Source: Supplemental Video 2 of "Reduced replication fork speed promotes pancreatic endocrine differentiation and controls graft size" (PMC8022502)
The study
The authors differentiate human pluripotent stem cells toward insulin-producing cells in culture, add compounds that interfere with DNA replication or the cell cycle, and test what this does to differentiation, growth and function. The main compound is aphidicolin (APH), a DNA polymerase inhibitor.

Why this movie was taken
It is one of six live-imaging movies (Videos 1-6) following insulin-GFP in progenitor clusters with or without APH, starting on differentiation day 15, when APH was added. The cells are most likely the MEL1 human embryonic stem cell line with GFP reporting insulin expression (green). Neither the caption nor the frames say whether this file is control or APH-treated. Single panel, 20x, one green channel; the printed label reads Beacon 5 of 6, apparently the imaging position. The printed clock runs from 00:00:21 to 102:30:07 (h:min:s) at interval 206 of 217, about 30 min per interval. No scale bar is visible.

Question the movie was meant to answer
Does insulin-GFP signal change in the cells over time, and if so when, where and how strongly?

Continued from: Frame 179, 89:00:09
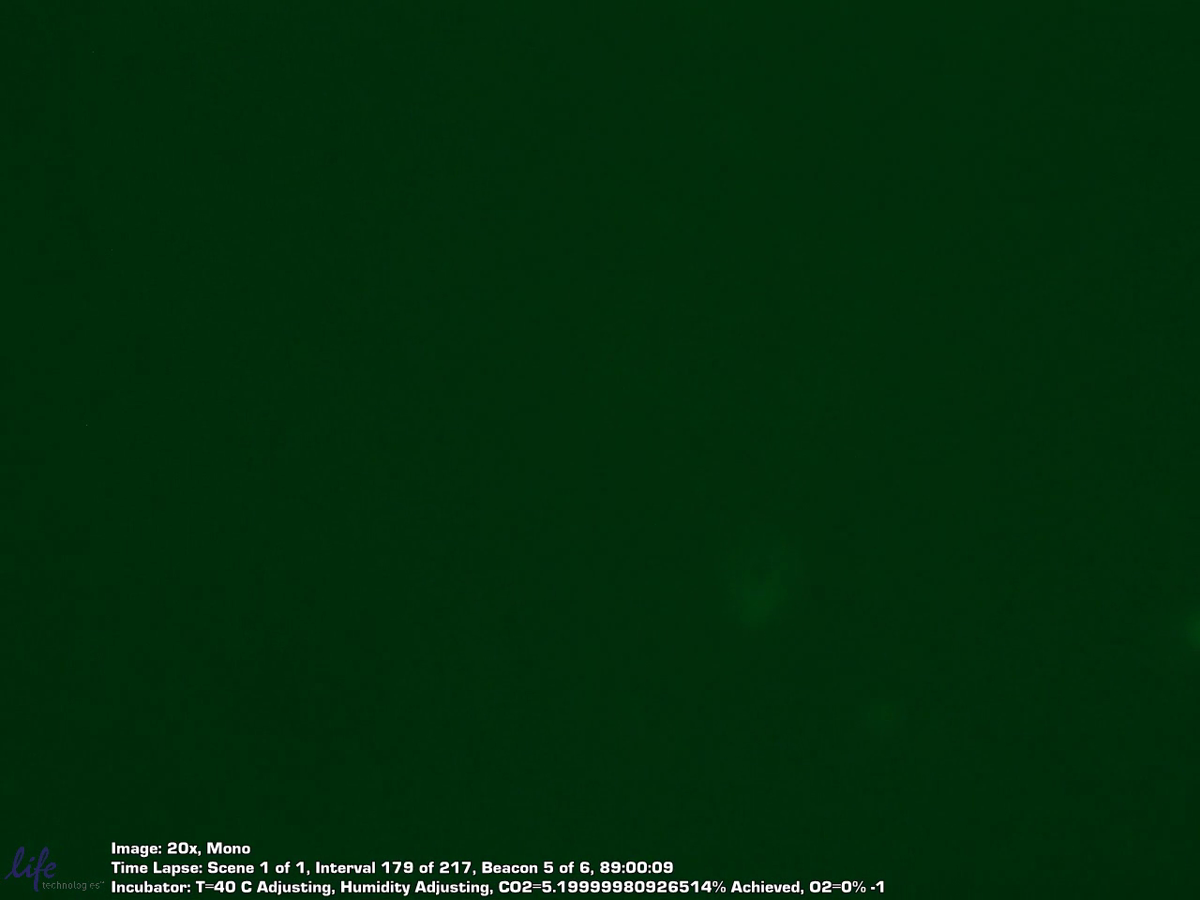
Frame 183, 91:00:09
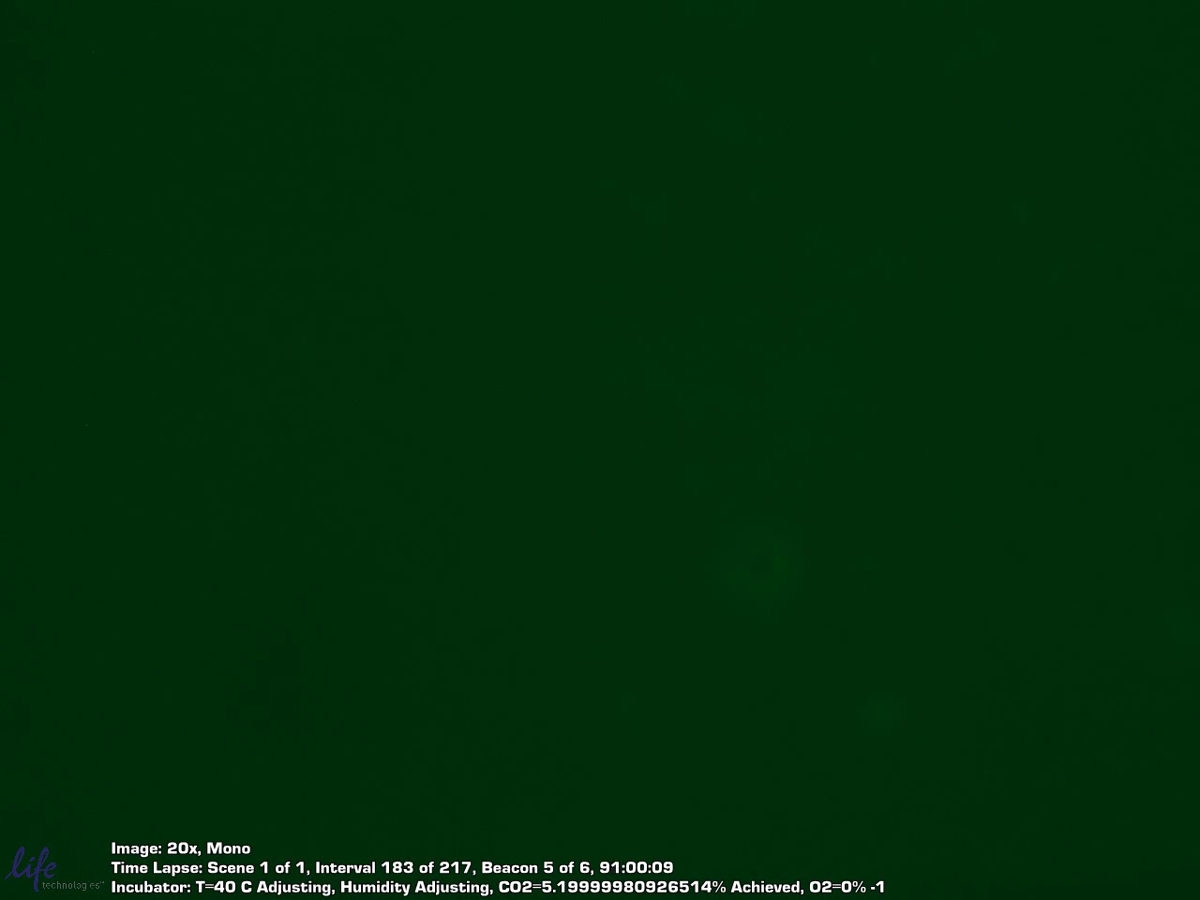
No insulin-expressing cell recovers over these two hours, and the last residual GFP spreads out and dims further. The main remnant is already a small ring with a brighter lobe on its lower side at 89 hours; the lobe is lost by 90, and a rounder, fainter ring remains at 90.5 to 91. The smaller patch below it keeps its place and dims only slightly, while the signal at the field's edge is nearly gone by 91. A ring that fades as it loses detail is what a defocused cell or clump typically looks like, so some GFP-containing material probably remains, lying farther from the focal plane. A dying cell swelling or leaking GFP could also fade, but would less readily form such a ring.

This makes focus a larger part of the final loss than I allowed at 89 hours, though it does not explain the earlier cell-by-cell disappearances. The fading therefore cannot be read as insulin shutting off, nor as an aphidicolin effect. Fainter hazes and a few barely visible spots elsewhere are too weak to count as new insulin expression.

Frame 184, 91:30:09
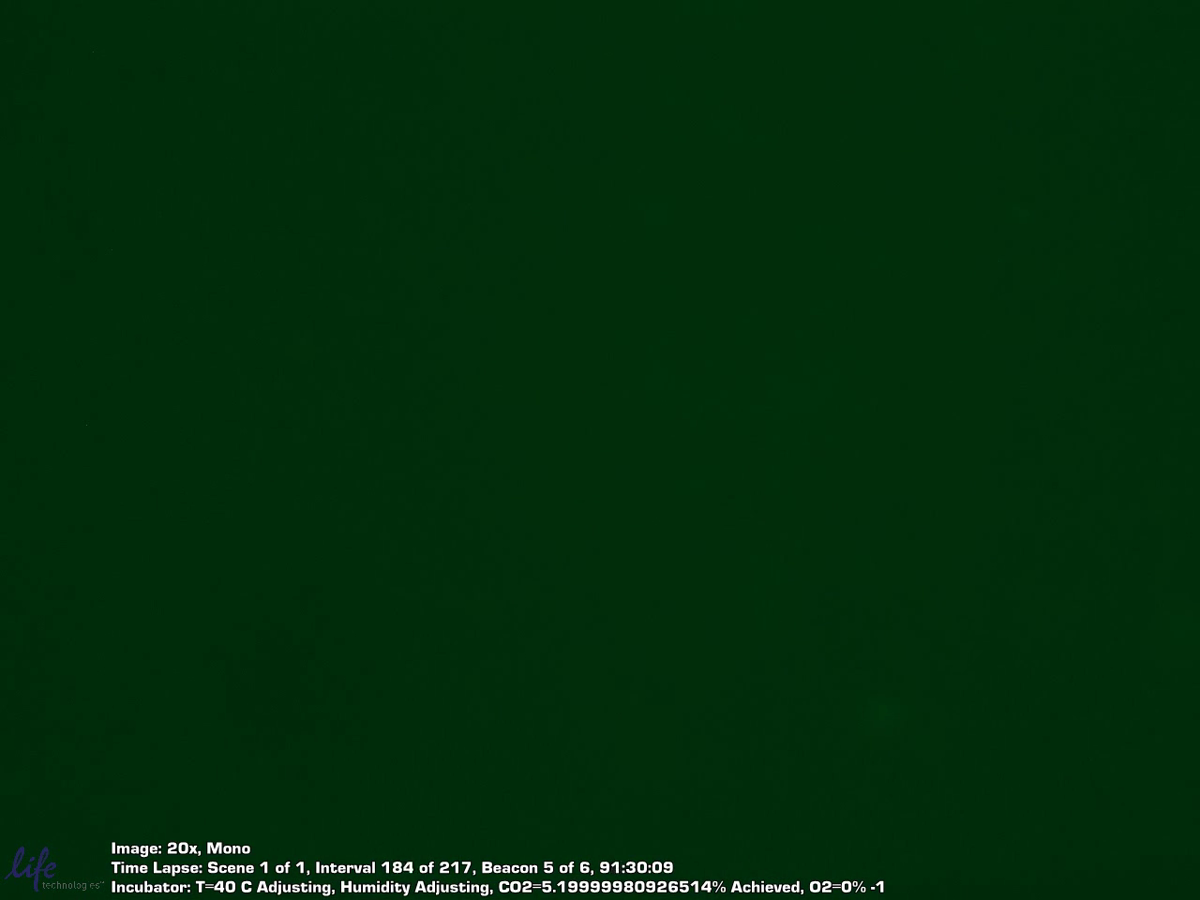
The insulin-expressing population shows no recovery, and its largest residue is now lost. The GFP-containing remnant that had spread into a faint ring is gone within this half hour, while the smaller patch below it keeps its place and remains detectable. A single focus drift should have blurred both, unless they lie at different depths, so my focus explanation at 91 hours needs narrowing: the ring's cell or clump probably lifted away by itself. Dead or dying cells often lose adhesion and float off. Rupture could instead have dispersed its last GFP, but no fragments are visible.

The persisting patch shows that some GFP remains, not that its cell is alive or still transcribing insulin. Very faint hazes where the cluster lay are probably residual or out-of-focus material, too weak to count as new insulin expression.

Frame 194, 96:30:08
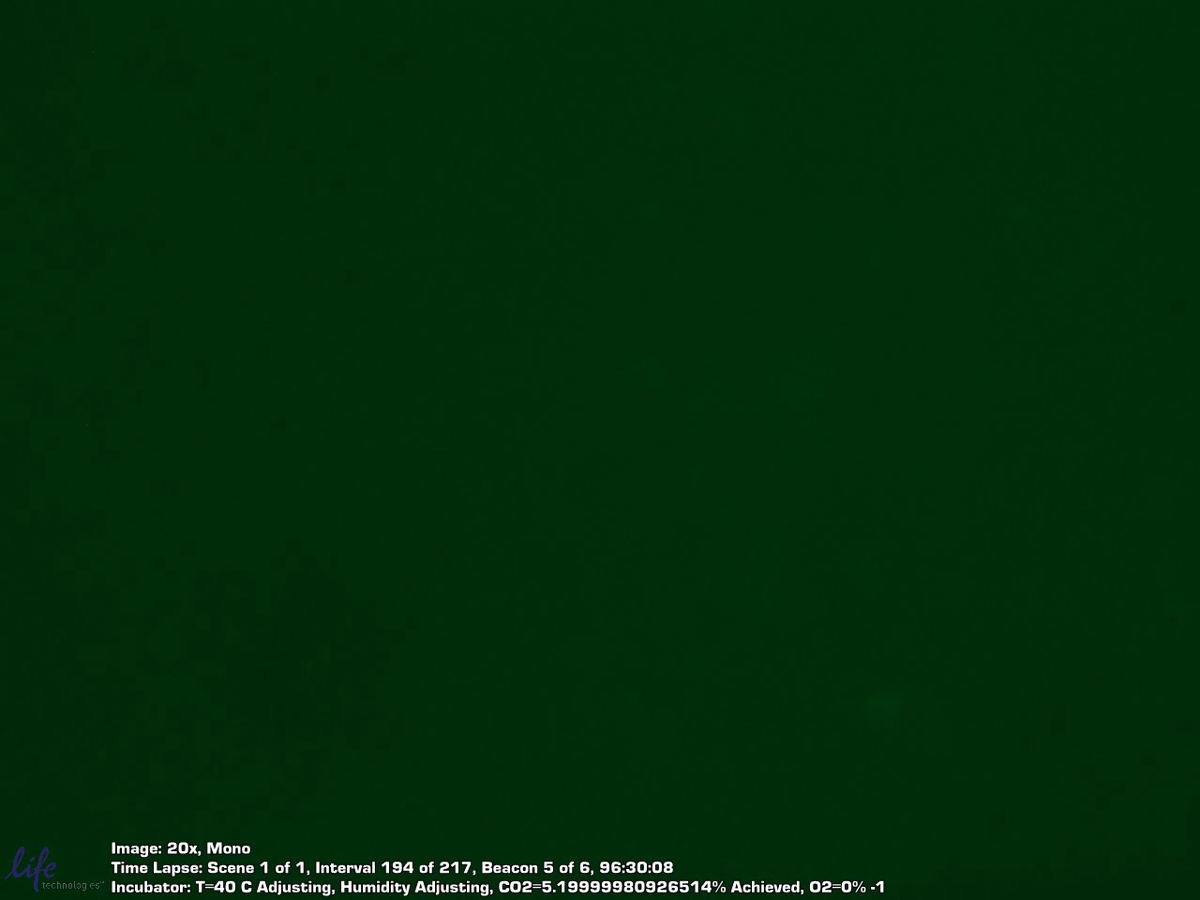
The insulin-expressing population shows no recovery over these five hours, and no new cell lights up. The last small patch of GFP holds its position and stays faint, at about the same strength throughout. Living cells here earlier crawled and reshaped within an hour or two, so a fixed patch fits a dead or dying cell, or trapped debris, better than an active endocrine cell. That inference is weak, however, because video compression leaves most of the field unchanged between frames in this dim stretch and would hide small movements. A ruptured cell would probably have lost its soluble GFP by now, so an intact but immobile cell, GFP held in a clump, or autofluorescent debris remain possible. The very faint hazes and spots where the cluster lay are no more than residues.

If healthy progenitors were still in focus, some might have crossed the insulin-GFP threshold by now. Their absence is compatible with loss of the whole culture, but unlabelled cells cannot be seen and the focal plane may have shifted. It therefore does not show that differentiation stopped, or that aphidicolin acted.

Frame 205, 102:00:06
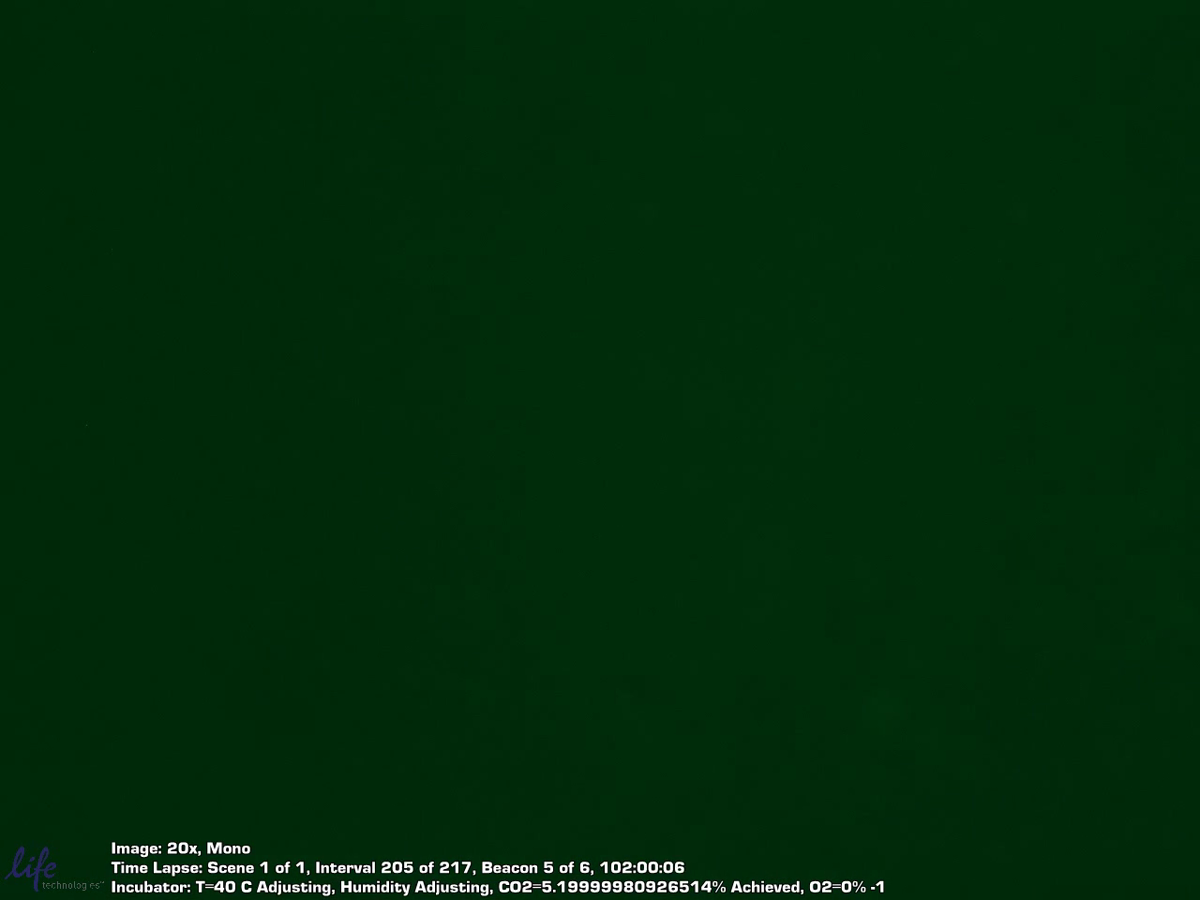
The insulin-expressing population stays lost, with no cell lighting up or recovering over these five and a half hours. The last GFP patch keeps its place and its strength through 101.5 hours. It looks fainter at 102, but the whole field, including empty areas, brightens abruptly in that one frame, so the dip does not show GFP leaking or breaking down. A few even fainter compact spots lie where the cluster was, most visible from about 97 hours, and they too stay put. Lasting, unmoving residues fit GFP trapped in dead cells or clumps, or autofluorescent debris.

Heat and drying remain possible causes of the earlier loss. The printed status reads 40 °C, with temperature and humidity marked as adjusting in this interval. Those marks switched between adjusting and achieved many times, last at 93.5 hours, so the status line is live, but the 40 °C value never changes and was already printed while insulin-GFP was rising. It could be a set point or a chamber reading, not the medium's temperature, so this is only a hint. The dark ending says little about insulin gene regulation or aphidicolin; the informative period is the earlier, gradual recruitment of insulin-GFP cells.

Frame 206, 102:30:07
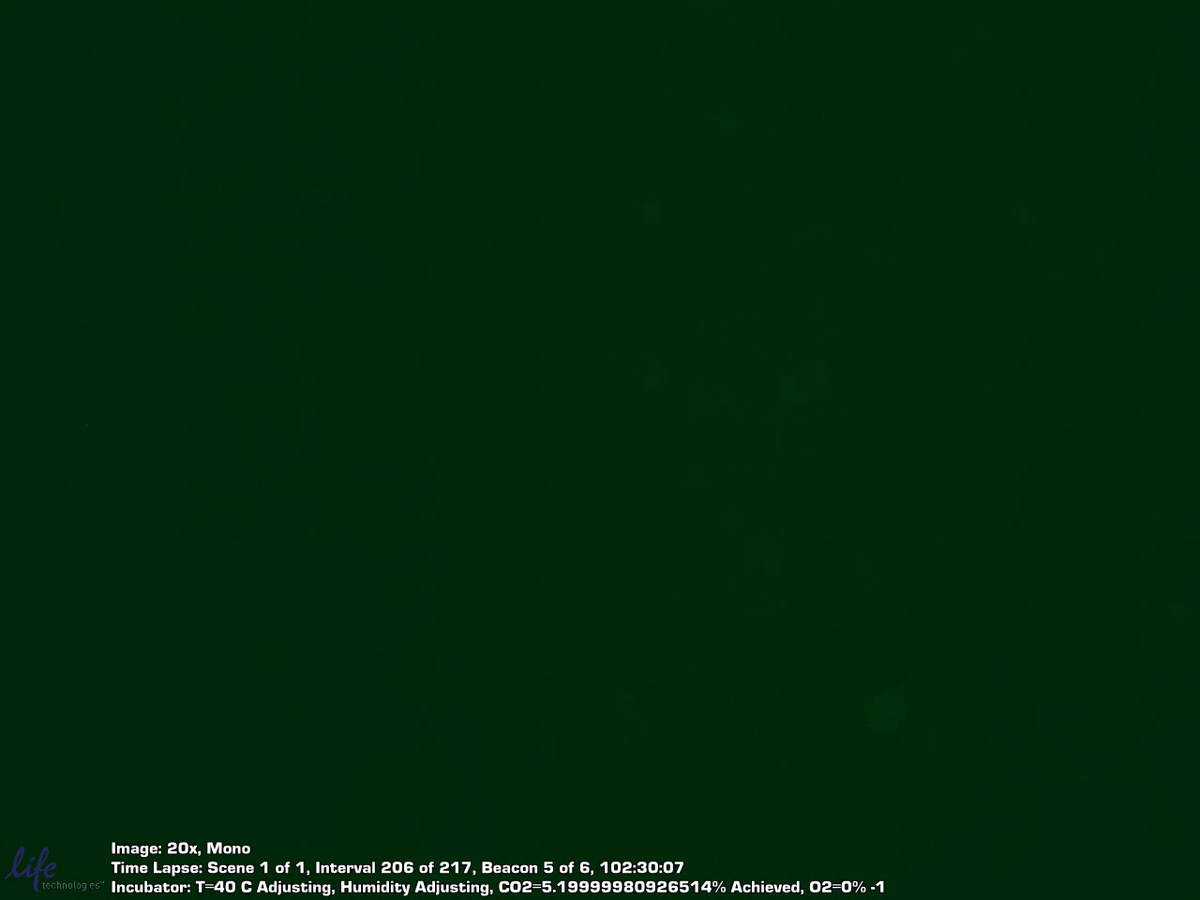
The insulin-expressing population remains lost, and no cell recovers in this last half hour. The last GFP patch holds its place, and its contrast is essentially unchanged from 102 hours.

Several very faint, compact spots can be made out again where the cluster lay, barely above background. Most sit where spots were already visible some five hours ago and were only masked at 102 hours, so they are not cells newly activating insulin; they are more likely residual cell bodies or debris, and some GFP-containing or autofluorescent material probably remains there. Whether any of it is alive cannot be told.

Over the movie so far, insulin-GFP spreads from about a dozen cells to about a hundred visible bodies, mostly between roughly 18 and 52 hours, rises further to a peak at about 65 to 70, and then disappears, half of it by about 77 hours and nearly all by 89. Without knowing the condition or having a matched control, neither phase can be assigned to aphidicolin.

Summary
Stem cell-derived progenitors enter the endocrine program individually. In other work, NEUROG3 drives them out of the cell cycle and toward hormone expression; here GFP reports only the later step, when insulin is active and enough reporter has accumulated. About a dozen weakly expressing cells are visible at 0 hours, with little change by 13.5. From about 18 to 20 hours, more cells cross the threshold; about 70 form a diagonal band by 39.5 hours and about 100 by 52. Most stay dim, so growth comes mainly from new cells becoming visible, helped partly by focus. The cells also crawl, stretch and contract, probably through actomyosin and changing adhesions, then spread beyond the band and form short-lived cords and clumps. From about 63 hours many round up. Total insulin-GFP peaks at about 65 to 70 hours, then cells vanish: half of the signal is gone by about 77 hours, nine tenths by 83, and only residues remain at 89. Death or detachment, with some focus change, explains this better than insulin shutting off. No recovery follows by 102.5 hours. The other five positions filmed on the same stage also rise, round up and collapse, so the loss is a culture-wide event.

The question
Partly answered. Insulin-GFP does change: it rises, then disappears. The rise begins near 18 to 20 hours, occurs in scattered cells that fill a diagonal band, and continues to about 65 to 70 hours. Visible bodies go from about a dozen mostly dim cells to about 100 at 52 hours and 145 at 70, with a few bright ones; the increase after 59 hours is partly cells spreading out and becoming separable. Focus shifts prevent a reliable measurement of intensity per cell. The fall runs from about 70 to 89 hours. Because cell loss and focus contribute, it does not show insulin repression. Whether aphidicolin changes any of this cannot be answered from this file. Among the six positions, 1 to 3 reach a higher total signal and lose half of it at 84 to 88 hours, while 4 to 6, including this one, are dimmer and lose half at 76 to 78. That could reflect two conditions, but no frame says which is which, and the amount of cluster in view differs.

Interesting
1. Insulin-expressing cells shift from spindles and wedges to rounded bodies: about a third are near-round at 52 to 61 hours, half by 67 to 70 and two thirds by 76. The shift starts at about 63 hours in all six positions, soon after a small rise in background over empty areas between 61 and 64, and before the main loss. This could be stress with weakening adhesion, or islet-like compaction. The shift is clear, its cause uncertain. Imaging actin and E-cadherin with a caspase-3/7 dye and a membrane-integrity dye would separate these.

2. Neighbouring cells stretch and creep along one diagonal from about 33 to 52 hours, suggesting a shared matrix track or cluster edge. I am moderately confident in the alignment, less in the guide. Phase contrast, laminin staining and integrin blockade could test it.

3. Signal vanishes cell by cell, suggesting unequal vulnerability, yet every position loses it. The printed status reads 40 °C throughout and switches between "Adjusting" and "Achieved" many times from 0.5 hours on, so it is live but does not coincide with the loss. Heat, drying, exhausted medium or phototoxicity remain plausible, and the reading may not be the medium's temperature. A medium probe, parallel 37 °C and unilluminated cultures, z-stacks and a constitutive nuclear marker would distinguish these from focus loss.

